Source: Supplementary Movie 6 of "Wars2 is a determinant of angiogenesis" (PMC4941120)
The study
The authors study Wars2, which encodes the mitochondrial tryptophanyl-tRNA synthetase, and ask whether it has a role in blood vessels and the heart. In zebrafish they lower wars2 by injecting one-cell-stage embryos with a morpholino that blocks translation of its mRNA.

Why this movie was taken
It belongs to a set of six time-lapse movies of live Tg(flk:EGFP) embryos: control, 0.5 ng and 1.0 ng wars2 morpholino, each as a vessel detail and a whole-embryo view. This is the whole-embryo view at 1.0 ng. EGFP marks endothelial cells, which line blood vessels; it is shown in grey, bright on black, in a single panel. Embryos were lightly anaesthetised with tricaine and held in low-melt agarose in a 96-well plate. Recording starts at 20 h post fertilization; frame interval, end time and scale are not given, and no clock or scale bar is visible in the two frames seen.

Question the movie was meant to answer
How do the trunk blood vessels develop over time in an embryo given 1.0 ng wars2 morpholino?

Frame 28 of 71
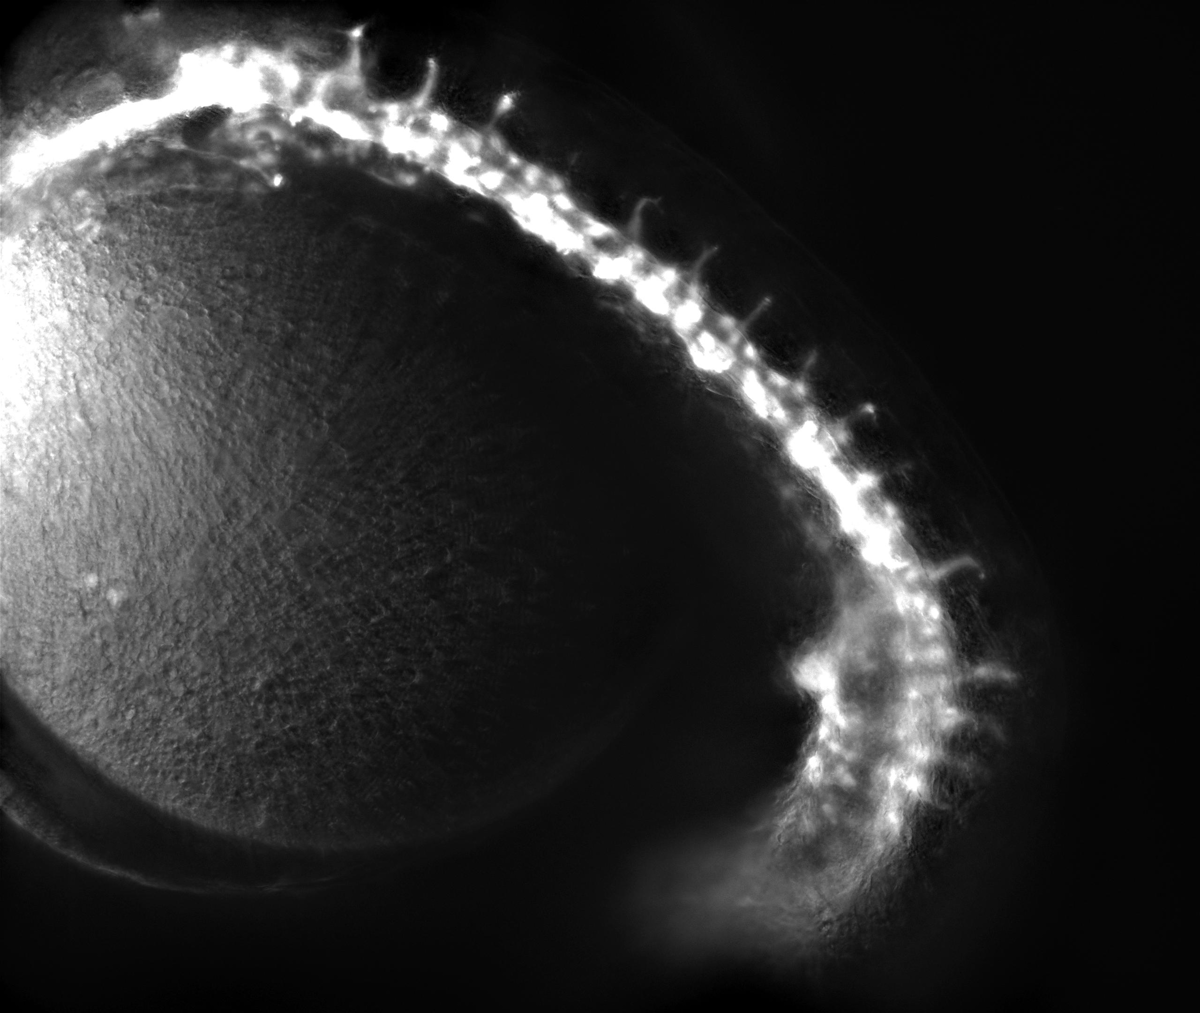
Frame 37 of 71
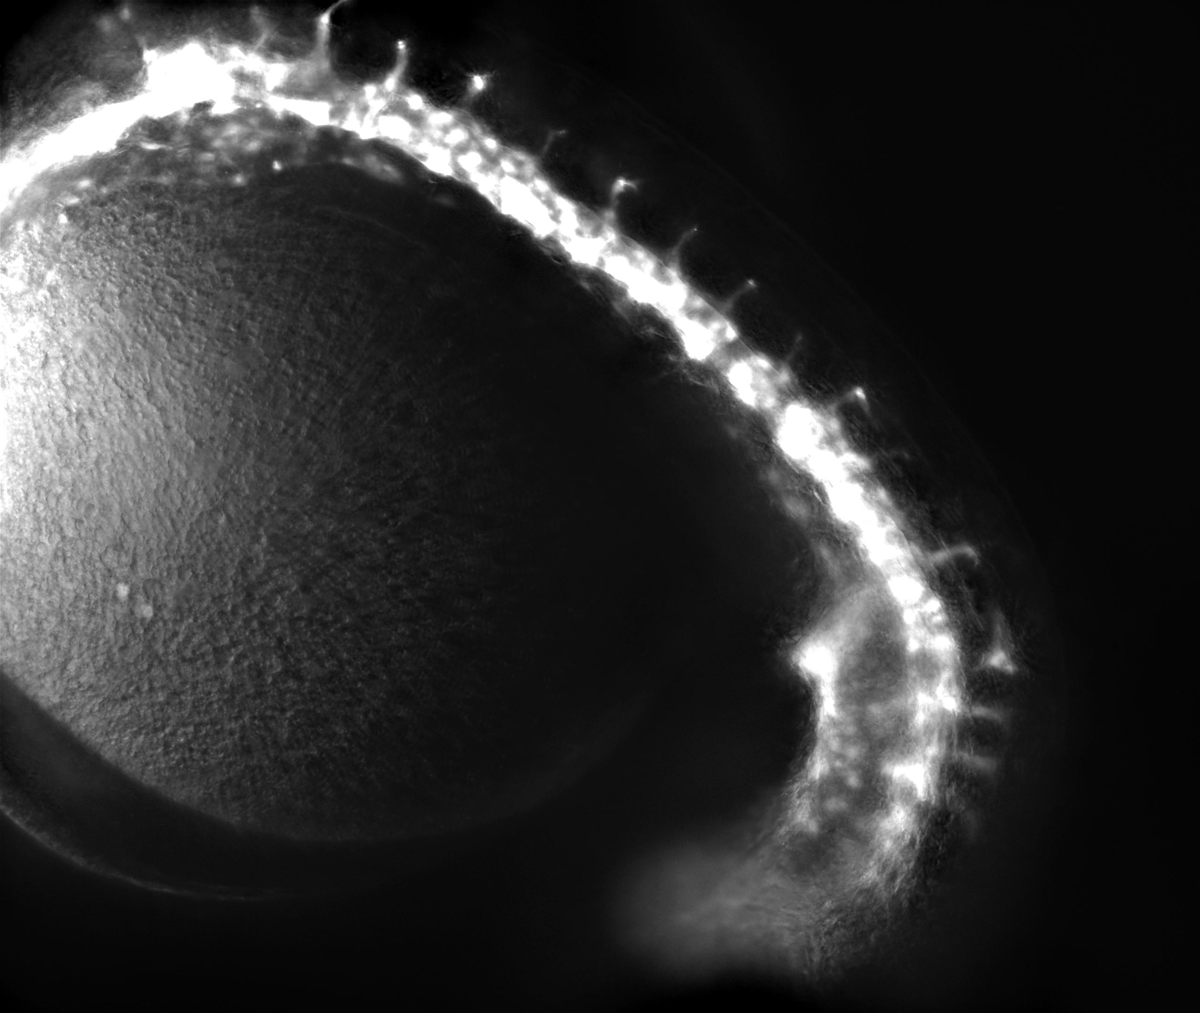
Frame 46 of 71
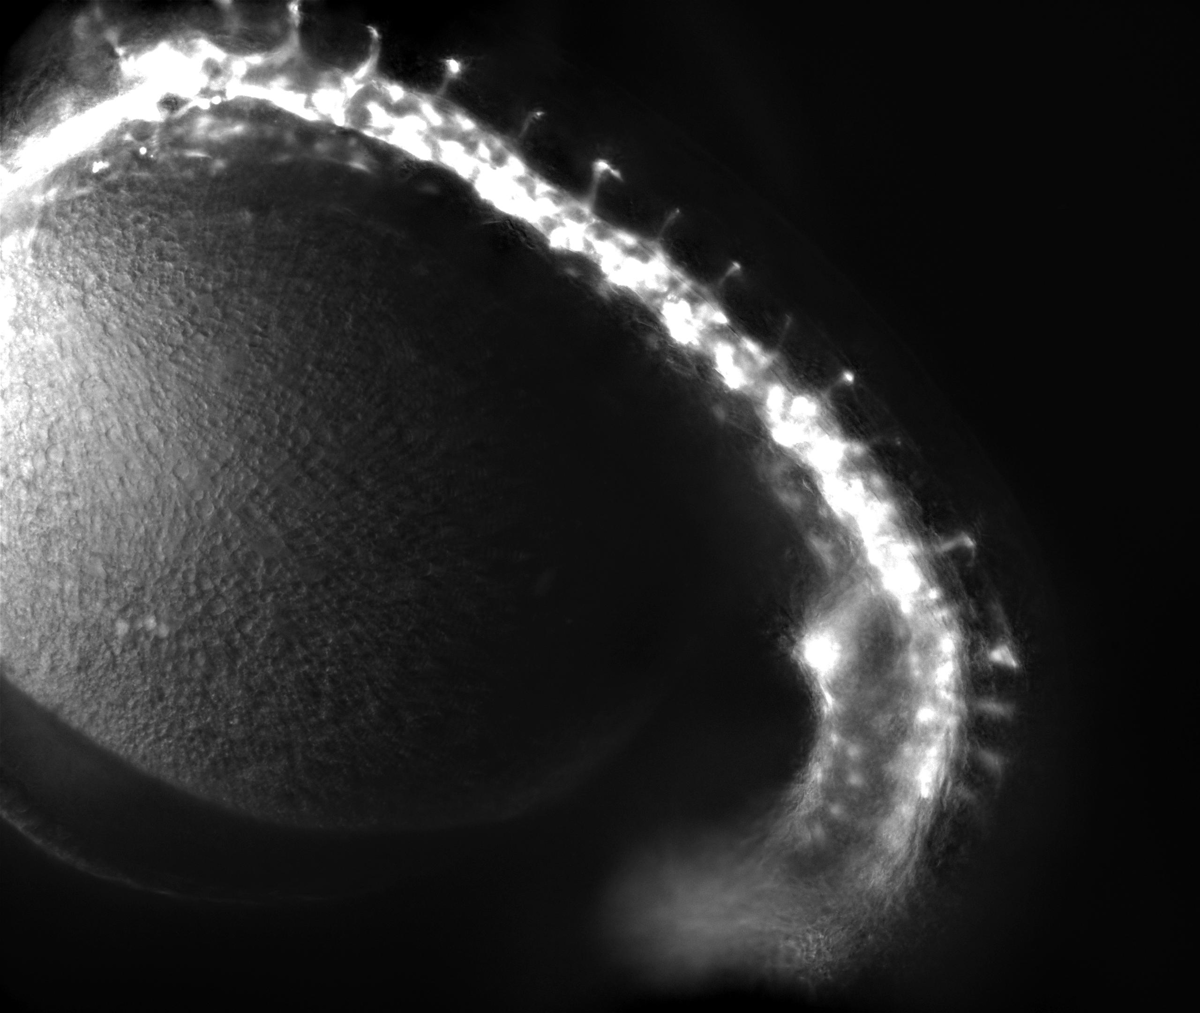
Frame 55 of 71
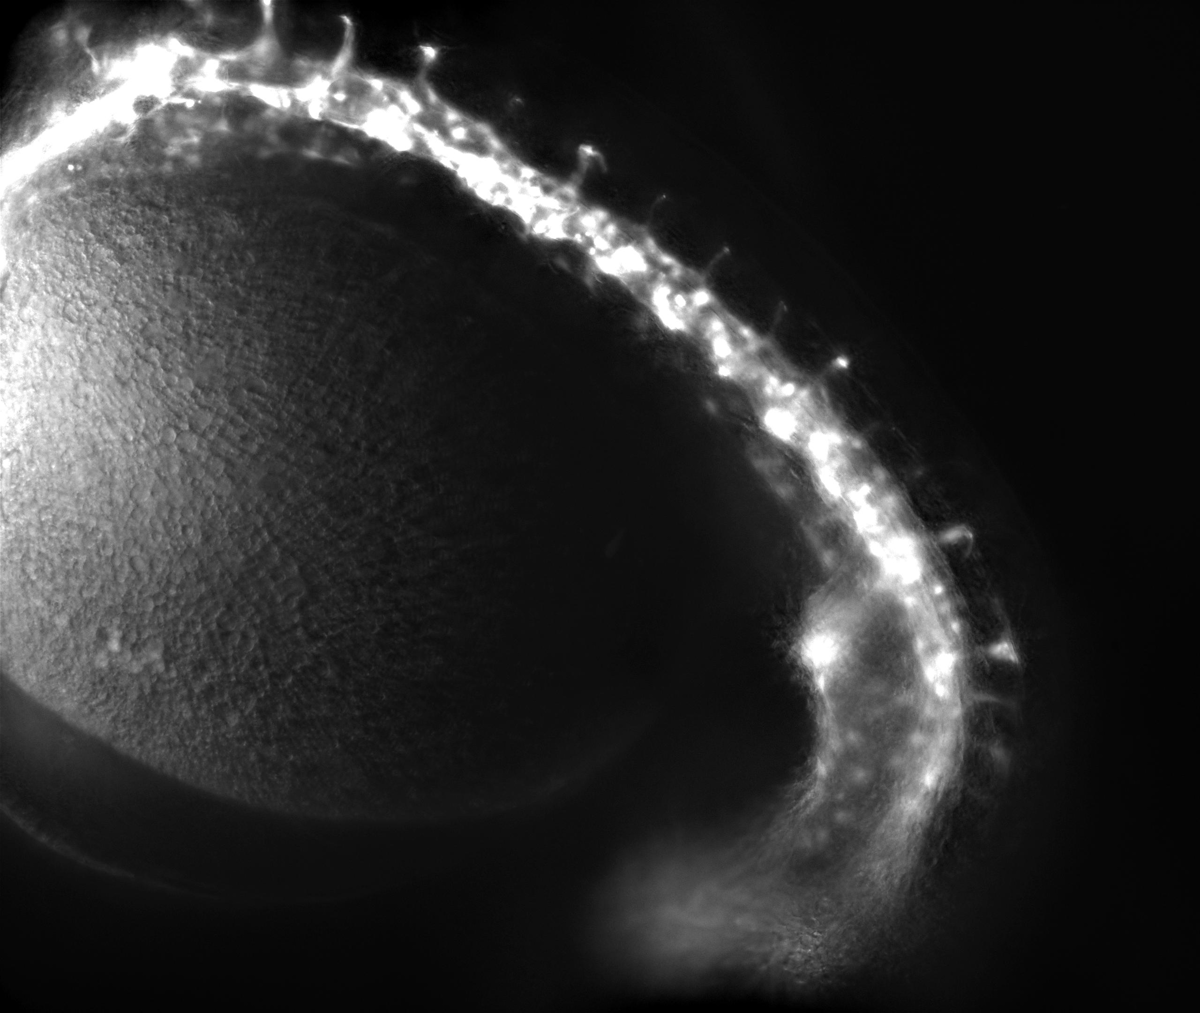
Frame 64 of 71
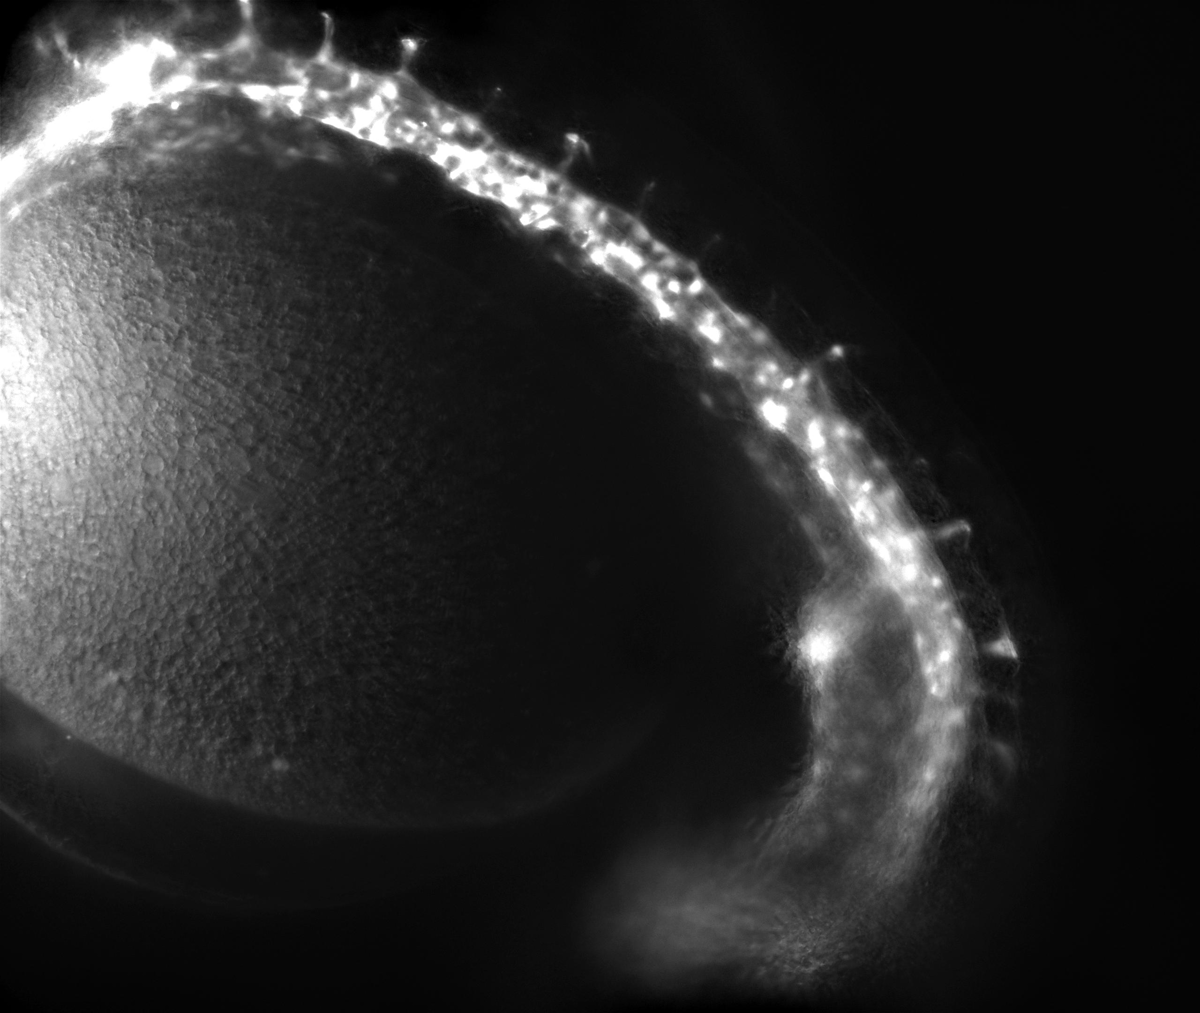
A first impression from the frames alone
Sprouts of different ages appear to stop growing in the same time window. Anterior sprouts start by about frame 7, tail sprouts by about frame 20, and the late sprout becomes a clear stalk only around frames 33-37. Yet from about frame 37 onward none gains obvious height. If each sprout ran out of its own cells or met a local barrier, younger sprouts should keep growing after older ones stop. A shared stop time points instead to an embryo-wide limit: depletion of pre-existing mitochondrial proteins or maternal Wars2, loss of VEGF supply, general arrest, or toxicity. This reading is an inference, and the late and tail sprouts are thin and hard to measure.

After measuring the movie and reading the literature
Stunted vessel sprouts do not stop together
In one zebrafish embryo with reduced wars2, six of seven measured trunk vessel sprouts had already stopped growing well before the supposed common stop and one stopped clearly later, all at about the same height above the main artery.

What could not be tested comes first. The decisive test, whether growth curves align better by absolute time or by sprout age, was not run, because sprout onsets cannot be read reliably beside a bright aorta. Somite, tail and heart growth were not scored. Only one embryo at this dose exists.

Intersegmental vessels normally climb from the aorta to mid-trunk, where the tip cell typically divides, and then a daughter continues dorsally. The first reader thought that sprouts in the morphant stop together near frame 37, implying an embryo-wide limit.

Half of this holds. Little grows after frame 37: 7 of 7 tips in the detail view of the same embryo moved 7 px or less up to frame 51 at the two lower thresholds, and 4 of 4 scorable tail sprouts were flat or falling relative to the aorta. One sprout of 7 crept up by 9 px to frame 55.

The common stop does not hold. At the middle threshold the seven sprouts arrive at frames 22, 35, 21, 20, 14, 24 and 16. Six of 7 had arrived by frame 27 in every measure; frame 37 only follows the last one, sprout 2, which arrives at frames 31-35. However, just this 1 of 7 is clearly late. The order of the other six depends on threshold, and a jump at frame 14 blurs the early ones. An early, broad embryo-wide window with one exception is therefore not excluded.

The plateaus are alike, 80-101 px in 7 of 7. That suggests a place-limited stall, which I put at about 50%. Evidence against it: in the 0.5 ng embryo only 3 of 6 sprouts sit at 90-101 px and the other 3 passed 140 px. Control sprouts slow at 115-141 px in 5 of 6 before reaching 165-235 px, and no morphant plateau reaches that slow-down level. So calling the stall level the myoseptum is untested. Each sprout running out of its own cells would look the same, because nuclei are not labelled. Cause and mechanism are not shown.

The source paper reports delayed or absent elongation; Fig. 3 and Supplementary Fig. 12 were viewed and contain images and defect counts, not growth curves. The nearest opened paper describes mid-somite stalling in nr2f1a morphants, and fars2 knockdown also shortens these vessels. What remains new is small: arrival frames and heights of seven sprouts in one embryo. Files s7 and s8 also appear swapped, so dose comparisons from these movies need care.

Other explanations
These overlap and need not sum to 100%.
1. Embryo-wide stop at one time near frame 37 (first reader). Against: 6 of 7 sprouts had arrived by frame 27 in every measure, and sprout 2 grew on afterwards. For: little grows after frame 37. About 10%. An earlier, broad embryo-wide window with one exception, or a systemic deficit that weakens all sprouts, is not excluded: about 25%.
2. Each sprout runs out of its own cells. Predicts similar heights at different times, as a barrier does; no nuclear marker separates them. About 35% as a contributor. The first reader counted this as contradicted; it is not.
3. General delay or toxicity. For: the morphant trunk looks shorter and thicker than control by eye, unmeasured, and cardiac oedema and a curved axis are described at 48 hpf. Against: little gross effect described at 24 hpf. About 30% as a contributor.
4. Visibility or focus artefact. Fading removes thin stalks late, but bright tips (sprouts 1, 3, 7, T1, T2) stay visible without clear growth beyond 10 px. About 5%.

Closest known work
Nearest: PMC4144922 (opened), nr2f1a morphants, where ISVs stall at mid-somite, midway between aorta and DLAV, at 30 hpf with fewer cells per ISV. Same: midway stall. Different: gene; end-point images rather than per-sprout timing in the passages read.
PMC4647328 (opened): nr2f1b morphants, 89% of ISVs stalled mid-somite against 7% in controls.
PMC8412281 (opened): sema3fb mutants, stalled ISVs by time-lapse; the tip cell typically divides at the horizontal myoseptum; VEGFR2 inhibition from 20 hpf shortens sprouts; recovery by 48 hpf.
PMC8440837 (opened): fars2, another mitochondrial tRNA synthetase; fewer complete and shorter ISVs at 50 hpf.
PMC4941120 (source, opened): delayed or absent ISV elongation in wars2 morphants.
PMC3176792 (opened): utp15, p53-dependent vascular patterning loss (title); the passage returned gave no stall detail.
Left as new: only arrival frames and plateau heights of 7 sprouts in one wars2 morphant.

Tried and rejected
Fixed-threshold heights failed where stalks faded or heads were detached (0.5 ng sprouts 1 and 3, 1.0 ng sprout 2 at the end); arrivals were taken from kymographs at three thresholds. Raw T4 growth after frame 37 disappears after aorta-edge correction. T5, and tail heights before frame 24, are unreliable. Alignment by age and by absolute time was not done. Somite, tail and heart growth were not attempted. A first cross-movie script failed on a syntax error and was replaced by checks. One wars2 search found no other wars2 zebrafish paper; three of four stall searches surfaced largely the same papers.

